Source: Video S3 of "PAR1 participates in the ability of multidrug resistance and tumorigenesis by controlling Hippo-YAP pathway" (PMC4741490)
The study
The authors use human gastric cancer cell lines to test how the thrombin receptor PAR1, switched on with the agonist peptide TFLLR-NH2, relates to Hippo-YAP signalling and to cell behaviour such as migration, invasion and drug resistance.

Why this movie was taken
It belongs to a set of time-lapse films of cell migration under different treatments. Here, MKN45 cells stably expressing PAR1 (MKN45/PAR1) had YAP1 knocked down by siRNA and were then incubated with TFLLR-NH2. In the scratch assay a cell layer is scratched in a straight line with a 200 µl pipette tip. Single panel, greyscale transmitted-light view, no fluorescent marker described. Black side bars are not part of the image. Frame interval, total duration and scale are not given; still images in the scratch assay were taken at 0 and 24 h.

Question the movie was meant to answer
How do PAR1-expressing cells with reduced YAP1 move, if at all, around a cell-free gap in the presence of the PAR1 agonist?

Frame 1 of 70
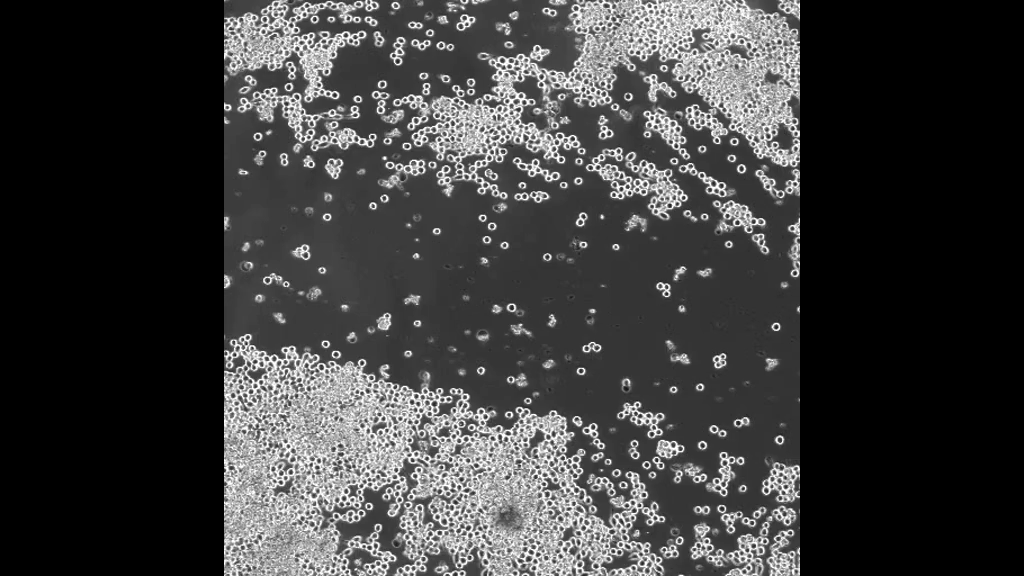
These are MKN45 gastric cancer cells, a poorly differentiated line known to attach weakly and grow partly as round, loosely joined cells, here expressing PAR1. TFLLR-NH2 mimics the tethered ligand that thrombin normally unmasks on PAR1. In other cells the receptor signals through Gα12/13 and Gq to RhoA, which builds contractile actin and restrains the LATS kinases; YAP then stays unphosphorylated, enters the nucleus and drives TEAD target genes. If this is the YAP1-siRNA film, the receptor and Rho can still signal but the transcriptional output is weakened, so the test is whether cells can move without it.

At the start the population looks poorly spread: nearly every cell is a compact, phase-bright sphere, with only a few elongated ones and no obvious broad lamellipodia. The cells pack into dense, probably partly multilayered masses on both sides of the gap. The lower margin is fairly continuous, whereas the upper one is frayed into islands and chains, as expected if weakly held cells tore away during scratching. Single round cells and granular clumps, probably dead or damaged cells, lie in the gap. Roundness suggests weak adhesion or high cortical tension, but one frame cannot separate these, nor show knockdown or motility.

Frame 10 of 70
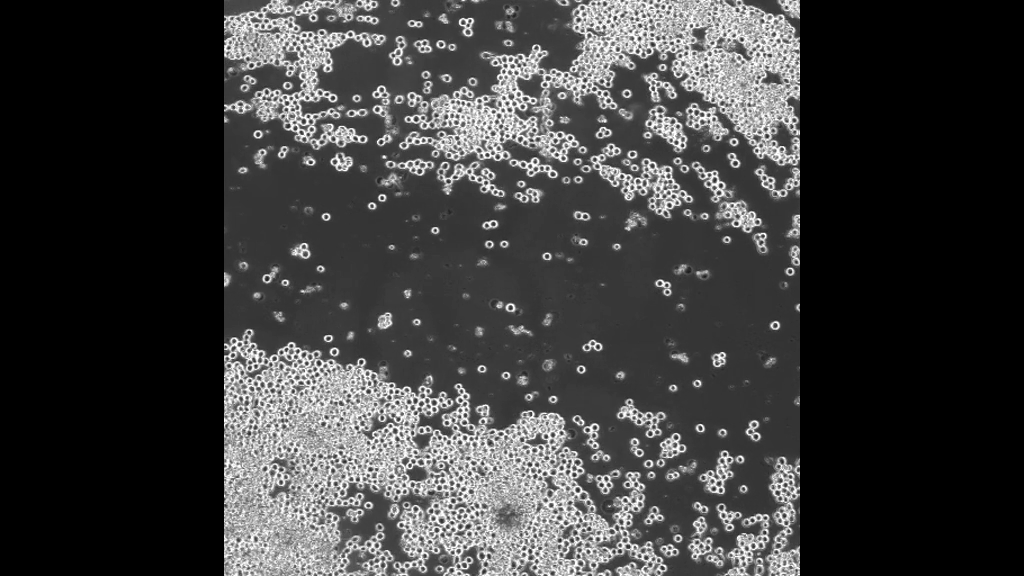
The cells are rearranging locally and sticking to their neighbours rather than migrating into the gap. Two separate round cells in the gap, just below the upper islands, draw together until they touch, and both were present from the start, so this pair is not a division. On the upper side a few loose chains fold into rounder clusters, although the islands as a whole keep almost the same area and number of pieces. Within the lower mass, small cell-free holes open near its edge, as expected if cells pull toward one another and leave space behind.

The lower margin has barely advanced, and most isolated cells in the gap stay close to where they began, still round and without visible lamellipodia. Movement is short and has no common direction toward the gap. Cell–cell adhesion plus cortical contraction, probably exceeding grip on the substrate, would explain this, although passive rolling or settling of weakly attached cells could contribute. With no control here, the missing spreading cannot be assigned to YAP1 loss.

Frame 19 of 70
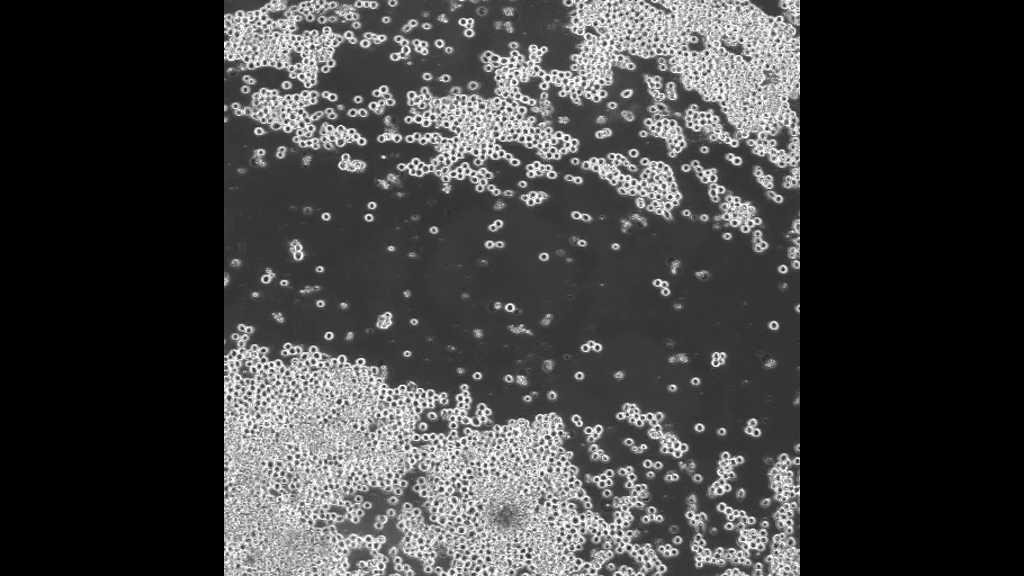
The cells keep consolidating into tighter groups instead of closing the gap. A second pair just below the upper islands stays about a cell width apart for most of the interval, then closes to contact late and quickly, while the neighbouring pair, already joined, pivots. Nearby single cells hardly move, so fluid drift is unlikely. A probable explanation is that the cells probe with fine protrusions too thin to see here, then adhere and contract, with cadherin contacts as one candidate for the bond.

The same behaviour at larger scale draws the loose upper chains into compact, smoother-edged islands. In the lower mass, the small holes near the edge have mostly closed, so I would correct the earlier reading: those holes were transient, and the sheet is reshuffling its neighbours. The lower front still makes no net advance and shows no obvious leading lamellipodia. The cells are therefore motile over short distances but not directed into the gap; the film alone cannot credit this to PAR1 or YAP1.

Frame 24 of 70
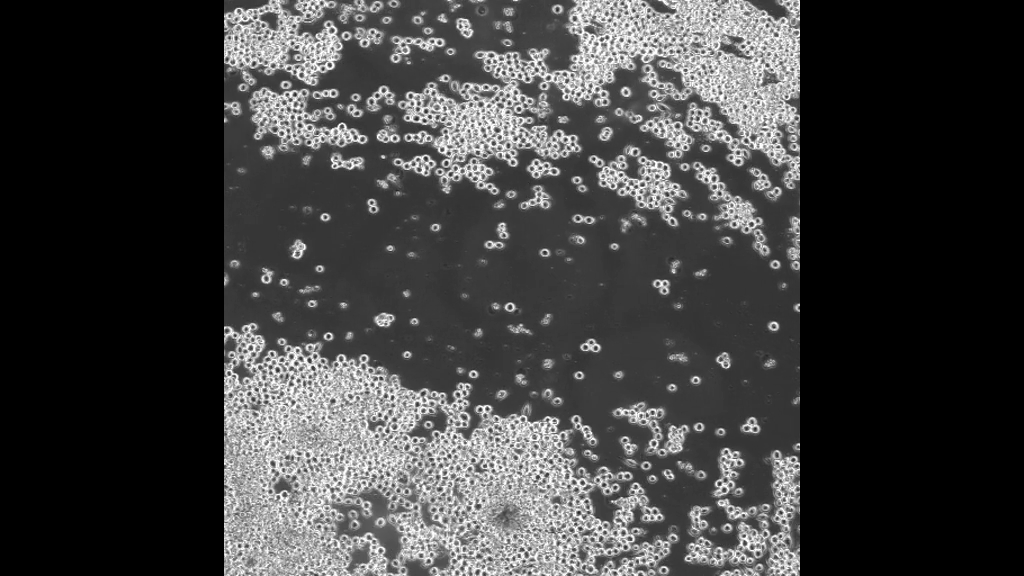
The cells are still gathering with neighbours, but some now show clear signs of active shape change. In a small island at the edge of the upper masses, cells lengthen into pointed shapes, stretch the group and mostly round up again, and another spindle-shaped cell appears at the lower margin. Such brief elongation suggests that these cells grip the substrate and pull, then lose traction, so passive rolling becomes a weaker explanation for the island movements.

In the gap, another separated pair closes to contact, and two three-cell chains fold into compact triangles. This maximises shared contacts, as expected if adhesion and cortical tension outweigh substrate grip. A larger upper island draws in its tail, leaving a few cells behind, while a small hole opens deep in the lower mass.

Apart from a small cluster building up at one end, the lower front barely moves. Cells can therefore deform and move without sustaining directed migration, although YAP1's role remains untested here.

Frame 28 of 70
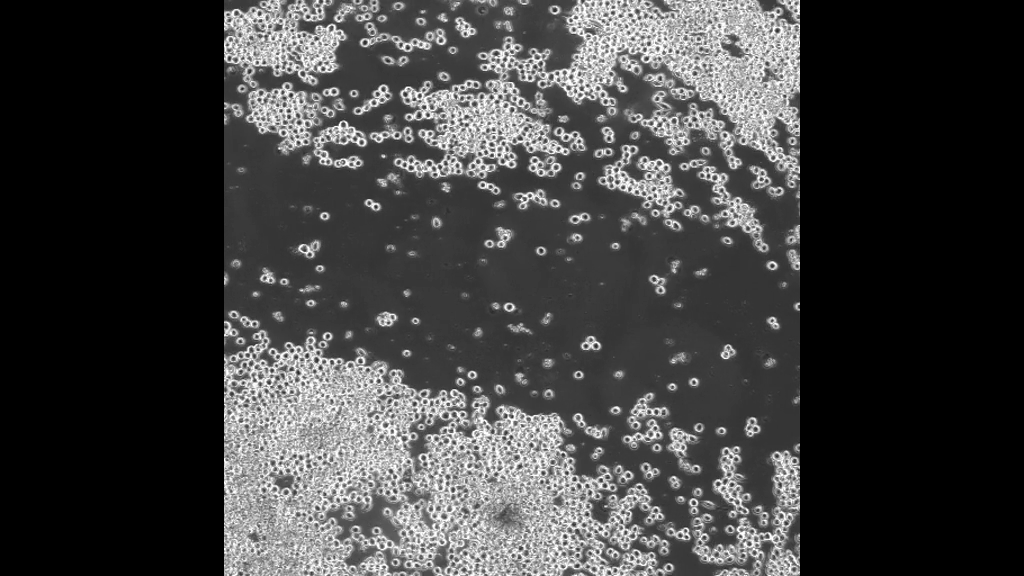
The cells' contacts now look reversible: groups loosen as well as tighten. In the gap, one three-cell triangle opens into a bent chain, while another loosens briefly and closes again, and a compact clump further along unfolds as its cells lengthen. I would therefore soften the earlier idea that the groups simply maximise shared contacts. More likely, cohesion and each cell's own contractile pull compete, so bonds hold while partners slide and pivot.

Cells are also being lost and gained. In the pivoting pair below the upper islands, the outer cell turns lumpy, breaks into granules within two or three frames and stays granular, probably blebbing and dying. Its smooth partner closes onto the neighbouring pair and makes it a group of three. Elsewhere an isolated round cell becomes two smaller touching cells with no close neighbour to supply the second, so it probably divided.

The spindle-shaped cell at the lower margin is soon no longer distinguishable among round neighbours, so its substrate grip looks short-lived. At one end of the lower front the small cluster opens out and several cells detach ahead of the edge, while the rest of the front stays in place.

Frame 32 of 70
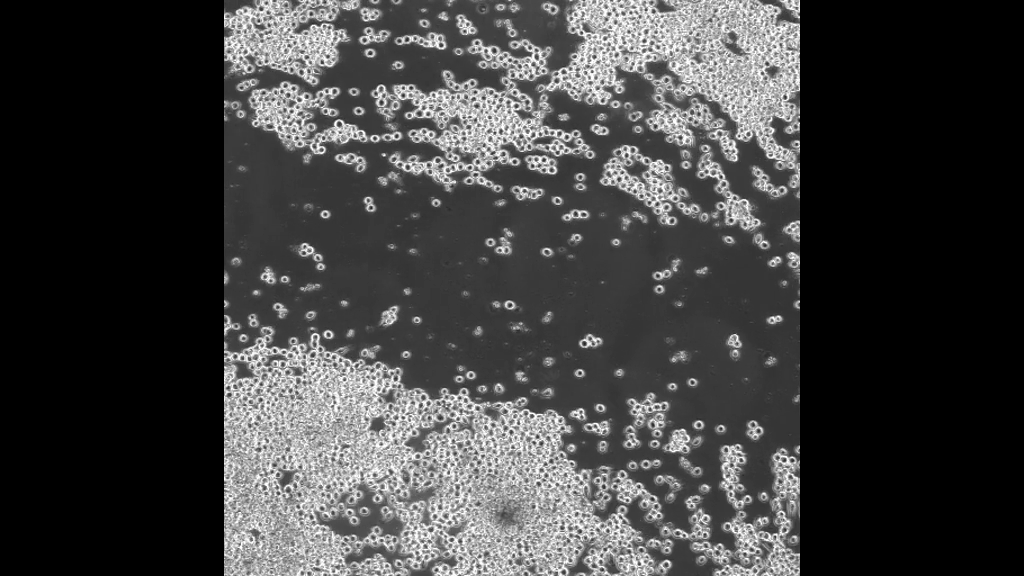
The cells are now swapping neighbours, and at least one appears to crawl between groups. Just below the upper islands, a cell pulls out of a short chain, lengthens into a spindle and crosses several cell widths to a nearby pair, which ends as a row of three round cells. This corrects my earlier claim that elongation does not lead to crawling: here it probably did, though only until a new contact formed. Rounding afterwards suggests that substrate grip is given up once cell–cell adhesion takes over. An isolated cell elsewhere lengthens and rounds up without going anywhere.

Some groups grow by division instead. In a group of three facing the lower mass, the largest, roundest cell is replaced by two small ones, making four, and a single cell near the upper islands lengthens and then splits into two small touching cells.

At one end of the lower front, a cell that had detached moves about two cell widths further into the gap and stops against a granular clump, so some cells do leave the edge singly. Along the rest of the front there is no advance, while holes open near the edge of the lower mass. Whether YAP1 loss limits this motility cannot be told from this film.

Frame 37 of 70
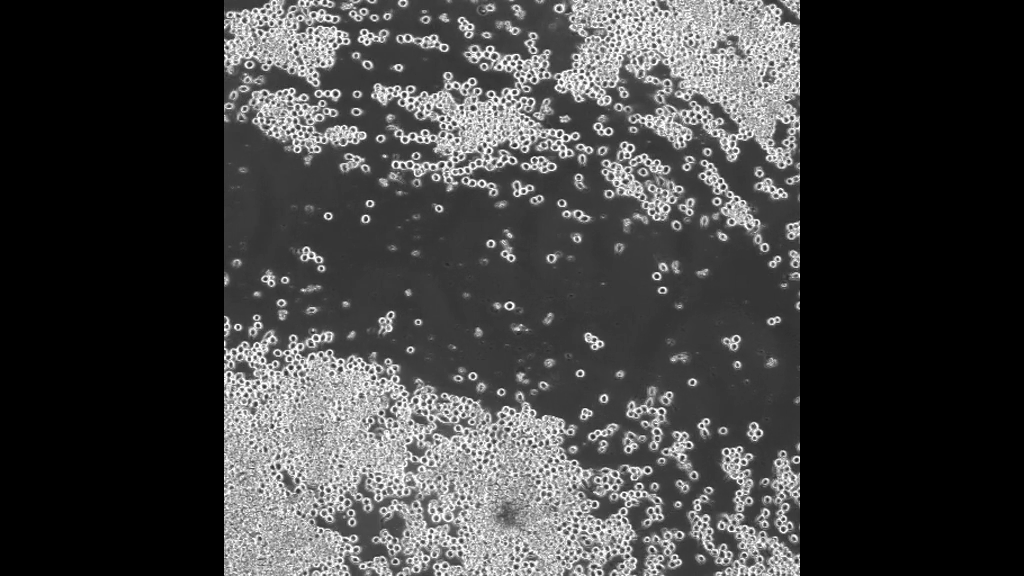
The cells keep making and breaking contacts, and bonds formed earlier can now be seen to fail completely. Below the upper islands, a touching pair in the gap gradually separates from the cell beneath it to about a cell width. Nearer the lower side, one cell drops off the end of a small chain and its partners fold into a triangle. I would therefore correct my earlier view that bonds hold while partners slide: some release, probably when each cell's pull on the substrate exceeds a weak or immature junction.

Detached cells can find new partners. Beside a compact clump at the frayed end of the lower mass, an elongated cell reaches a neighbouring single cell and they end as a small rounded group, which supports short, contact-ending crawls. Not every larger group comes from joining: in the four-cell group facing the lower mass, another large round cell becomes two small ones, making five, so it probably divided.

Inside the lower mass, the holes near the edge fill while the larger deep gap persists. At one end of the lower front a short oblique chain of cells begins to stand out from the edge; the rest makes no clear advance. This does not reveal whether YAP1 loss limits directed migration.

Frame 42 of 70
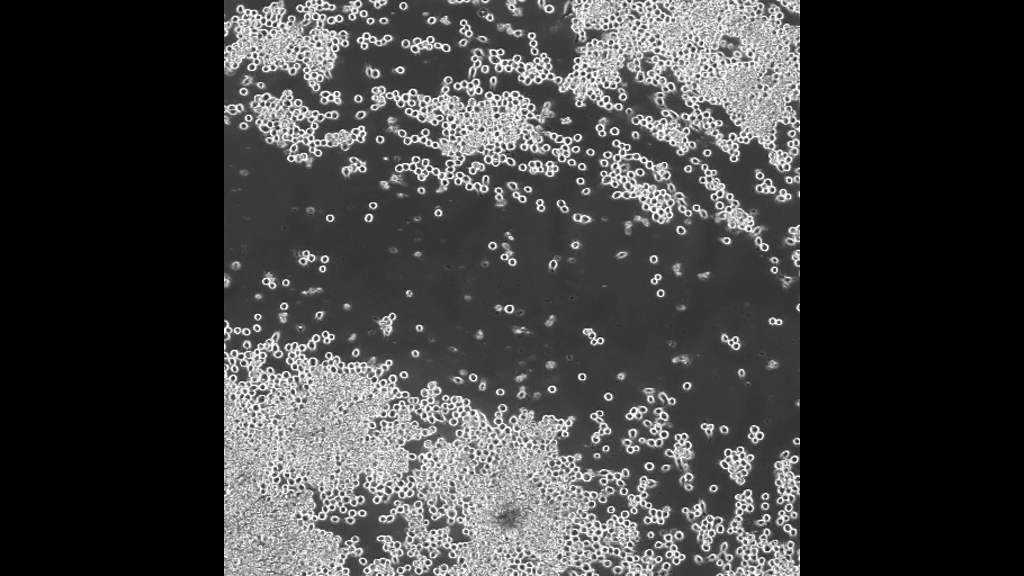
The cells keep exchanging partners, and below the upper islands a single exchange can be followed step by step. A lone cell first joins a nearby row of three, and the chain of four then splits in the middle into two pairs, so one cell has changed partners. New junctions therefore do not simply add to old ones. Pulling on both sides probably breaks the weakest contact in the chain.

Division continues alongside. Further along the gap, a round cell gives way to two smaller touching cells while both its neighbours remain in view, and at about the same time the large round cell of a nearby trio also becomes two. With the earlier cases, about six cells in the gap have probably divided. PAR1 activation has been linked to proliferation in this same cell line (PMC2933627), but without a control the film cannot show whether YAP1 loss slows it. Nearby, an elongated cell turns its long axis with little travel, as if testing grip without holding a direction.

Beyond the frayed end of the lower mass, a column condenses into a rounded cluster. At the opposite end of that front, a strand now stands about two cell widths ahead of the original edge, while a hole opens behind it and the dense mass sits about one cell width back. Elsewhere the fronts make no clear advance.

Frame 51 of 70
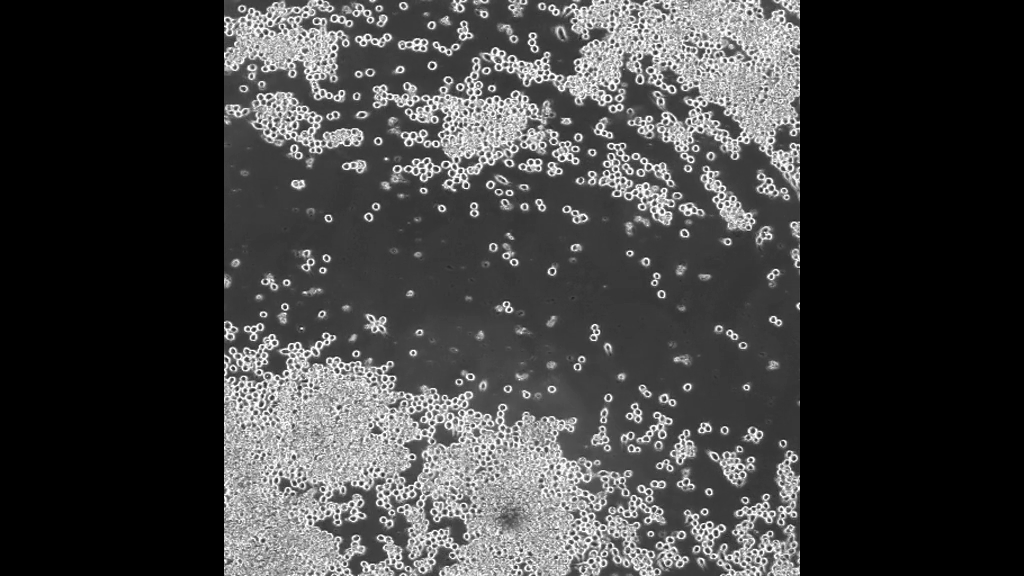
The cells still exchange partners, and a departing cell can now be followed to a new one. In the gap facing the lower mass, one cell leaves a small chain early, crosses about two cell widths and later touches a lone cell. Another separates from the same chain late and ends as a detached spindle. A nearby compact group unfolds into a row of four, then loses contact at both ends but keeps its small inner pair together, again suggesting that some junctions are weak.

Mid-gap, a large, smooth, round cell that has stood almost still beside debris since the start suddenly becomes two smaller touching cells. No free neighbour could supply the second, so it probably divided, and a poorly spread single cell can evidently still complete mitosis.

At the corner of a larger cluster beyond the frayed end, a spindle stays extended for several frames, then shortens without drawing the cluster along. Probably its traction cannot overcome cohesion and the followers' grip.

The hole in the upper mass narrows only a little. The strand ahead of one end of the lower front stays attached and does not lead the rest forward, so the cells are motile but poorly directed, for reasons this film cannot assign to YAP1.

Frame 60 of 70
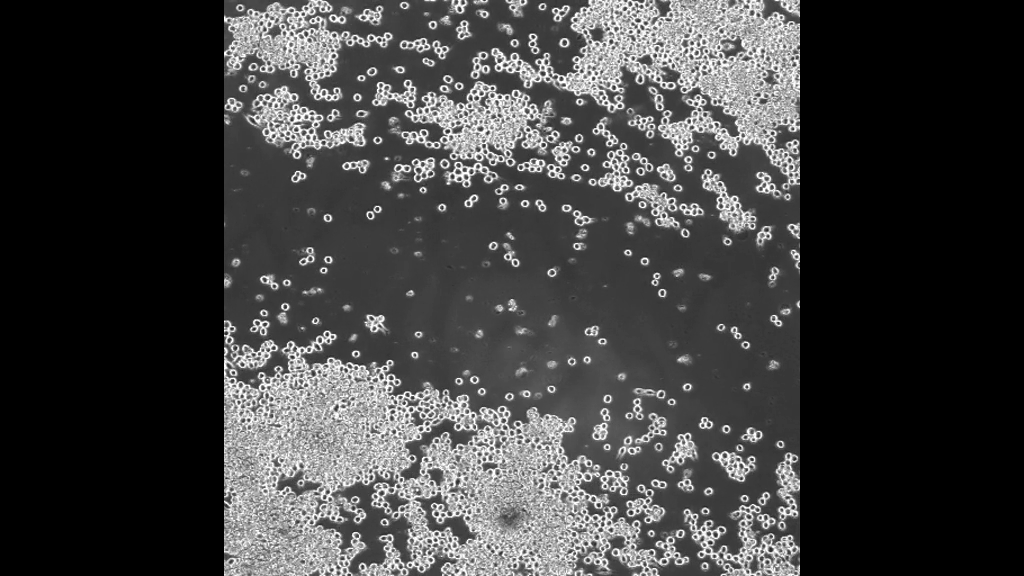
The cells' groupings are turning over in both directions, and the earlier gathering is partly undone. Around the upper islands the cells lie in slightly more separate pieces than before, and in the lower mass a cleft near the edge widens. This is expected if contractile pull keeps loading weak junctions until some let go.

In the gap, the detached spindle rounds up and returns to the three cells it had left. Those three fold into a tighter triangle before the returned cell loosens again, so detachment need not mean dispersal. A nearby pair separates early and stays apart.

Further into the gap, the two smooth daughters of the recent division become granular together, within a frame or two of each other, and stay so, probably through blebbing and death. Because both sisters fail only about eight frames after they appear, damage inherited from the mother or a faulty mitosis is a possible cause. Whether YAP1 loss contributes is unknown without a control.

Late on, a cell beyond the frayed end of the lower mass stretches strongly towards a neighbour, showing that traction persists. The lower front still makes no clear advance.

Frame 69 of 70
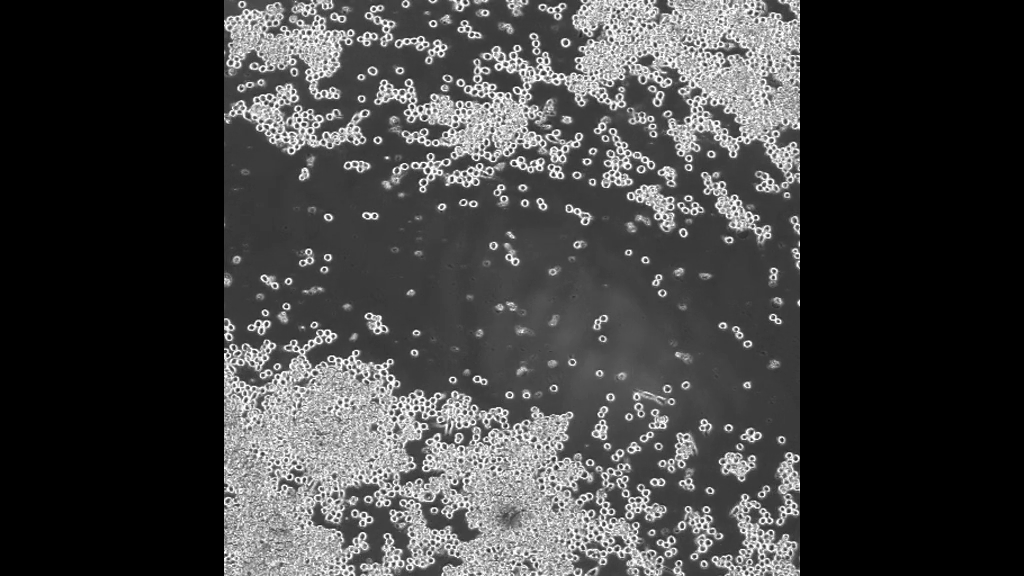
The cells end much as they have behaved throughout: motile and loosely cohesive, but without a shared direction. Just in front of the lower mass, two single cells close to contact and stay joined, while further along a round cell steadily leaves its neighbour, covering a cell width or so without visibly elongating. Movement therefore does not require a spindle shape; fine, unresolved protrusions probably help.

At the front itself, spindle-shaped cells appear behind the outermost strand, mid-interval and again at the end, pointing into a widening cleft. They probably pull across it or are stretched as it opens, so some traction runs away from the gap.

Beyond the frayed end, the stretched cell is again strongly extended at the end, suggesting that substrate grip is not always as brief as I said. In the gap a spiky clump smooths into rounded cells, while an upper island loosens into open arms.

The lower front still makes no clear advance. Cells move locally under the agonist, but whether YAP1 loss limits closure needs the matched control.

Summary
MKN45/PAR1 cells behave here as weakly spread, loosely cohesive cells in which cell–cell adhesion, cortical contraction and brief substrate grip compete, while some cells divide and a few die. PAR1 can drive Rho-dependent contractility in other cells, but no reporter shows that signalling here. Times are frame numbers, as no interval is given.

At frame 1, nearly all cells are round and the upper side is frayed. By frames 24–37, chains have gathered into fewer islands and some cells elongate; from about 43 the islands break into more pieces again. Between frames 26 and 49 at least seven cells in the gap probably divide (26, 31 twice, 34, 40 twice, 49). One cell fragments at 24–27, and both daughters of the division at 49 turn granular at 56–57, probably dying. Throughout, cells swap partners; at 28–32 one cell probably crawled between groups. At frame 69, several spindles are strongly extended, yet most cells remain round. Holes and clefts inside the masses open and fill repeatedly, while the gap stays open.

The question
The movie answers this partly. If this is the YAP1-siRNA film, the cells move, but mainly locally: they join, pivot, separate and occasionally cross a few cell widths (frames 24, 32, 37, 42, 51, 69). They do not migrate together into the gap. Most of the lower front stays within about one cell width of its first position. The exception is one end, where cells detach (25–33) and a strand comes to stand about two cell widths ahead of the original edge by frame 42, then stalls. The upper islands rearrange without bridging the gap.

In the film of the same cells given agonist alone, parts of the lower edge advance by roughly four cell widths and a strand reaches out from the upper mass, so the stalled front is consistent with reduced YAP1 limiting directed migration. That is one field per condition, with different starting layouts and unknown frame interval. Control-siRNA and no-agonist films are absent, knockdown is not shown, and the treatment is inferred from file order. MKN45 cells' weak attachment could also contribute.

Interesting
1. Contacts are readily reversible: chains split and cells change partners (frames 28–51). Junctions may be weak or immature; MKN45 cells are reported to carry altered E-cadherin. I am confident of the exchange, but not of its cause. Imaging labelled cadherin, restoring wild-type E-cadherin and measuring contact lifetimes would test it.

2. Division and death both reshape the groups: several small touching pairs are sisters, not partners that met, and one sister pair dies about eight frames after birth. PAR1 activation has been linked to proliferation in this line (PMC2933627). I am confident of the events, but not that YAP1 or the agonist sets their rate. Counting mitoses and caspase-positive cells across matched siRNA and agonist conditions would test it.

3. Some cells switch between round and spindle forms (extended most at 69), and internal holes and clefts come and go while the front stalls. Around frames 42–51 the dense mass sits back from the strand ahead of it. Cohesion and contractility may retract the layer from poorly adhesive substrate, a dewetting-like process. This is tentative; local cell loss or scratch damage could contribute. Varying matrix coating and inhibiting myosin, with nuclear tracking, would separate these.

